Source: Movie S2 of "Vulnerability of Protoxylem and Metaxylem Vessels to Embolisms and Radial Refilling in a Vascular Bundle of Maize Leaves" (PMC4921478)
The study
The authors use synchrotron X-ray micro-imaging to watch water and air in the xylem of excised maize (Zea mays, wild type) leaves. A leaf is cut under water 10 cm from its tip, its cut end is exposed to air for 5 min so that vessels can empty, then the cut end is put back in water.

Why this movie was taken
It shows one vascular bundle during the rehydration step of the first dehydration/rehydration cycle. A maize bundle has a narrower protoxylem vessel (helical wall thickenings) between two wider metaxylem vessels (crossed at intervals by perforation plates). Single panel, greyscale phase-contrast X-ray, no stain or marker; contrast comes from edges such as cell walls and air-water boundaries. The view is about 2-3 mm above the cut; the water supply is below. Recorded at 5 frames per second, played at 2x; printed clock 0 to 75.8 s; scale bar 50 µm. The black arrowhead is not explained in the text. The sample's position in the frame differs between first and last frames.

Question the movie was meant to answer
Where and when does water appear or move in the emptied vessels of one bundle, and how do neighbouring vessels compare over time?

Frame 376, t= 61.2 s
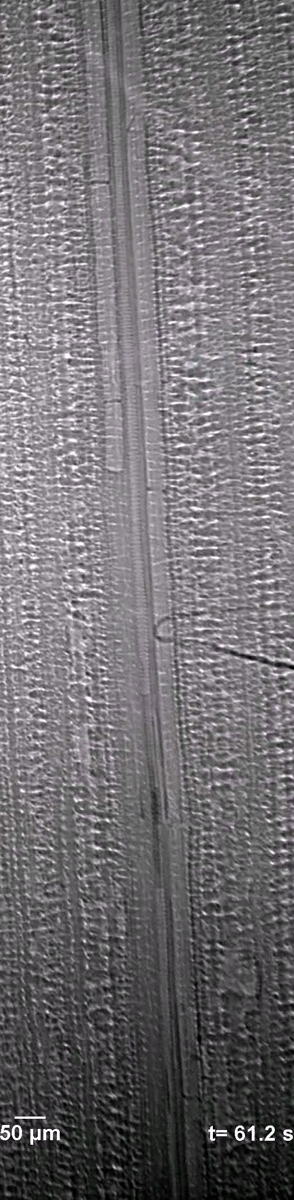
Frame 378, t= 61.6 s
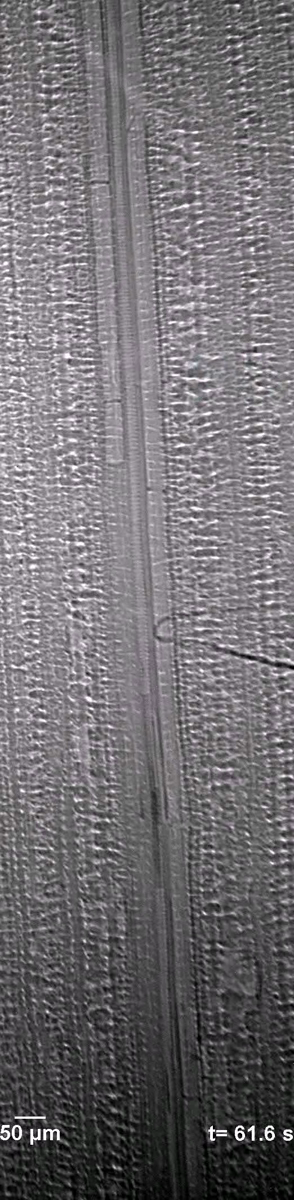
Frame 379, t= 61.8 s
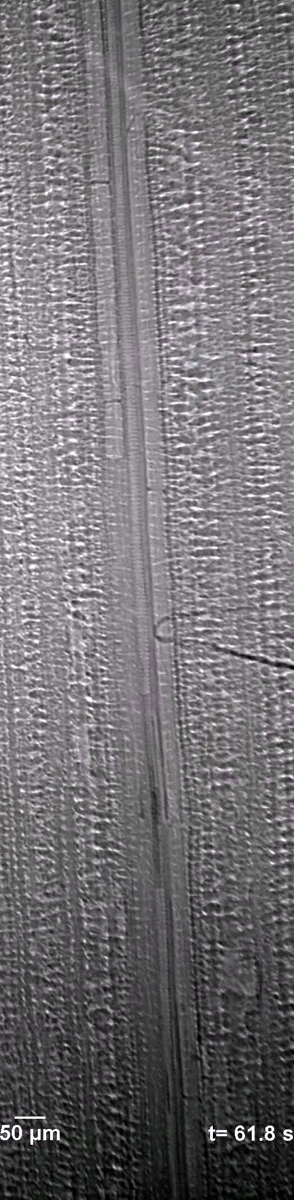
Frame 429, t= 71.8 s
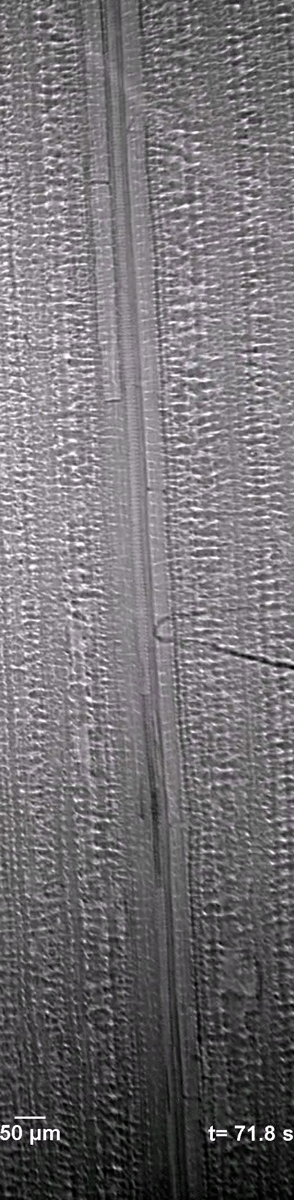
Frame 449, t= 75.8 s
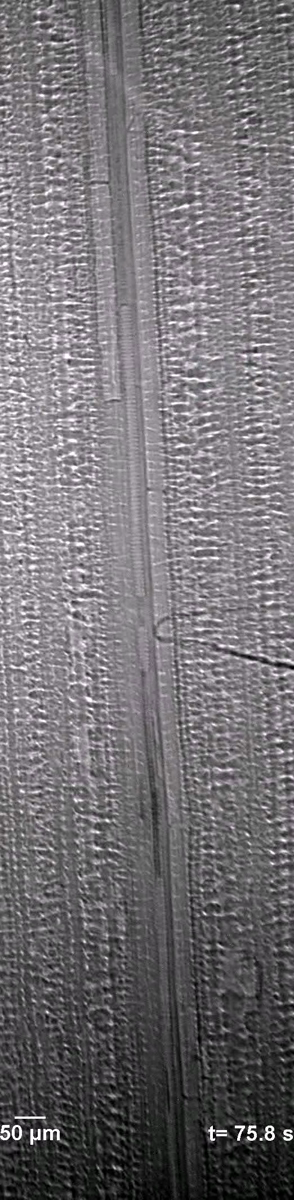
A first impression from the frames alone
Distant protoxylem stretches fill in one 0.2 s step and then freeze. Seen: between 72.0 and 72.2 s the helical contrast drops along about 390 µm, a separate gap of about 50 µm opens lower down, a gas pocket of about 70 µm is left, and the lower end of the older filled stretch shifts by about 15 µm. All edges then hold to the end. Inference: simultaneous change at separate sites suggests a shared gas column whose pressure or volume changed suddenly. Film collapse on ridged walls could make short plugs, but a slug of 390 µm seems to need more water than a thin film would hold, so bulk inflow, gas displacement out of view or collapse of a vapour-rich pocket should be considered. No visible neighbour supplies this water in the same step.

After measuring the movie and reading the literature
Emptied leaf vessel refills in one sudden jump
Once, in one bundle of a cut maize leaf being rehydrated, about half a millimetre of an air-filled water pipe filled at three separate places between two frames 0.2 s apart, with no source for the water visible in the picture, and then almost stopped.

Untested first: the cause. One event in one bundle was seen, no pressure or inflow path was recorded, and 5 fps cannot separate simultaneous from very fast sequential filling.

A maize leaf bundle carries a narrow protoxylem vessel between two wider metaxylem vessels. After emptying in air and rewetting, the left metaxylem refilled in stages, pausing at perforation plates, and stopped at its last plate in view near frame 394. About 7 s later, between 72.0 and 72.2 s, the protoxylem changed in one frame interval.

That observation holds. A 390 µm stretch filled, an isolated 53 µm slug appeared lower down, and the older column gained 47 µm at its top and lost 17 µm at its bottom. Blocks clear of overlays are unchanged at frame 430 and complete at 431. The clock is continuous and the rest of the image quiet. The authors' arrowheads appear one frame early. 'Freeze' needs softening: the long slug's top receded about 5 µm and the small slug shrank slightly.

Where did the water come from? A whole-field test finds gains only at these three sites and no loss but the small retreat. Gas between the slugs is unchanged within noise, so films in view could supply at most about 15-20%. The metaxylem meniscus did not jump. The source is therefore out of view or not resolved.

Sudden jumps are not exotic here. The metaxylem jumped at 3 of 3 plate releases measured, with similar volume in two, and S1 shows a single one-frame protoxylem slug. Several sites in one step were seen in 0 of 2 other movies.

I favour a capillary burst linking the sites within this vessel, at about 40%. Several results weaken it: earlier flickers moved the column's ends in opposite directions, the metaxylem burst at frame 368 did not move the protoxylem ends, gas continuity is not shown, and wall seepage was never measured. Figure 1 shows dense pits towards the protoxylem, so the authors' radial influx remains a serious rival.

The paper marks both new pieces (Figure 4A) and tabulates them at 65-75 s and 1.7 µm/s, drawing volume as a ramp; it never states the single step. Stop-and-jump menisci and snap-off or coupled jumps in rock are known. This is a new case of a known kind; its use is as a caution that average speeds can hide bursts.

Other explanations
1. Local radial influx from the metaxylem or parenchyma, the authors' reading: about 22%. For: the event follows the third metaxylem stop by about 7 s, and protoxylem water first appeared as the metaxylem stopped at its first plate; S1 also shows a one-frame slug. Against: needs a very high rate at three places at once; no metaxylem meniscus jump at 431 (slow drift about 0.2 px), though a vessel fed from below need not move.
2. Axial slug from above, B and C being secondary plugs: about 20%. Against: A's upper end is inside the view, and the gas between A and B is unchanged.
3. Wall-film collapse within view: about 12%; could explain B alone. Against: fills are -48 (A), -81 (B), -66 (C) grey units per row beside a reference fill of about -55, while gas rows between change +0.1 and rows below -2.4; null drift reaches about 7 per row, so supply in view is bounded at roughly 15-20%, not zero. No clear pre-loading at A or B.
4. Collapse of a vapour-rich pocket: about 5%; vessels were opened to air, so near-atmospheric gas is expected.
5. Artefact: under 1%. The change is confined to the lumen, persists for 19 frames and is drawn in the authors' figure.

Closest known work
Nearest: PMC4921478, the source (opened). Same event and sites. Left as new: the single-step timing, same-frame change at three sites plus the retreat of the old lower end, and the absence of a visible supply.
PMC6331423 (opened, passages): 'stop-and-acceleration' of a meniscus at a mesh in a xylem-like channel. Same: pinned water released suddenly. Differs: one continuous column, not separate slugs.
PMC5507864 (opened, passages): X-ray imaging of snap-off and pore filling in rock; wetting layers swell for minutes first, which I did not detect here.
PMC7776970 (opened, passages): Haines jumps with retraction elsewhere; gas invading hydrophobic rock, the reverse displacement.
PMC4263702 (opened, passages): same laboratory, metaxylem refilling speeds in monocots.
PMC4861012, PMC10769832: search results only, not opened. Only the open part of PubMed Central was searched.

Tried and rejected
Gradual filling before 72.0 s: not found at A or B; positive control in a check.
Change at frames 430 and 435 as physical: arrowhead on and off.
Metaxylem meniscus drop at 431: none.
Water loss elsewhere in view at the step: none but D.
Protoxylem response to the metaxylem burst at 368: none; counts against coupling between vessels.
Faint change near y 1030: noisy, left out; below threshold in a check.
Registration of early to late field: failed, separate axes used.
S3 step detector hit mostly overlays; kymographs used.
Could not be run: faster imaging, wider view, pressure, film thickness, other bundles.

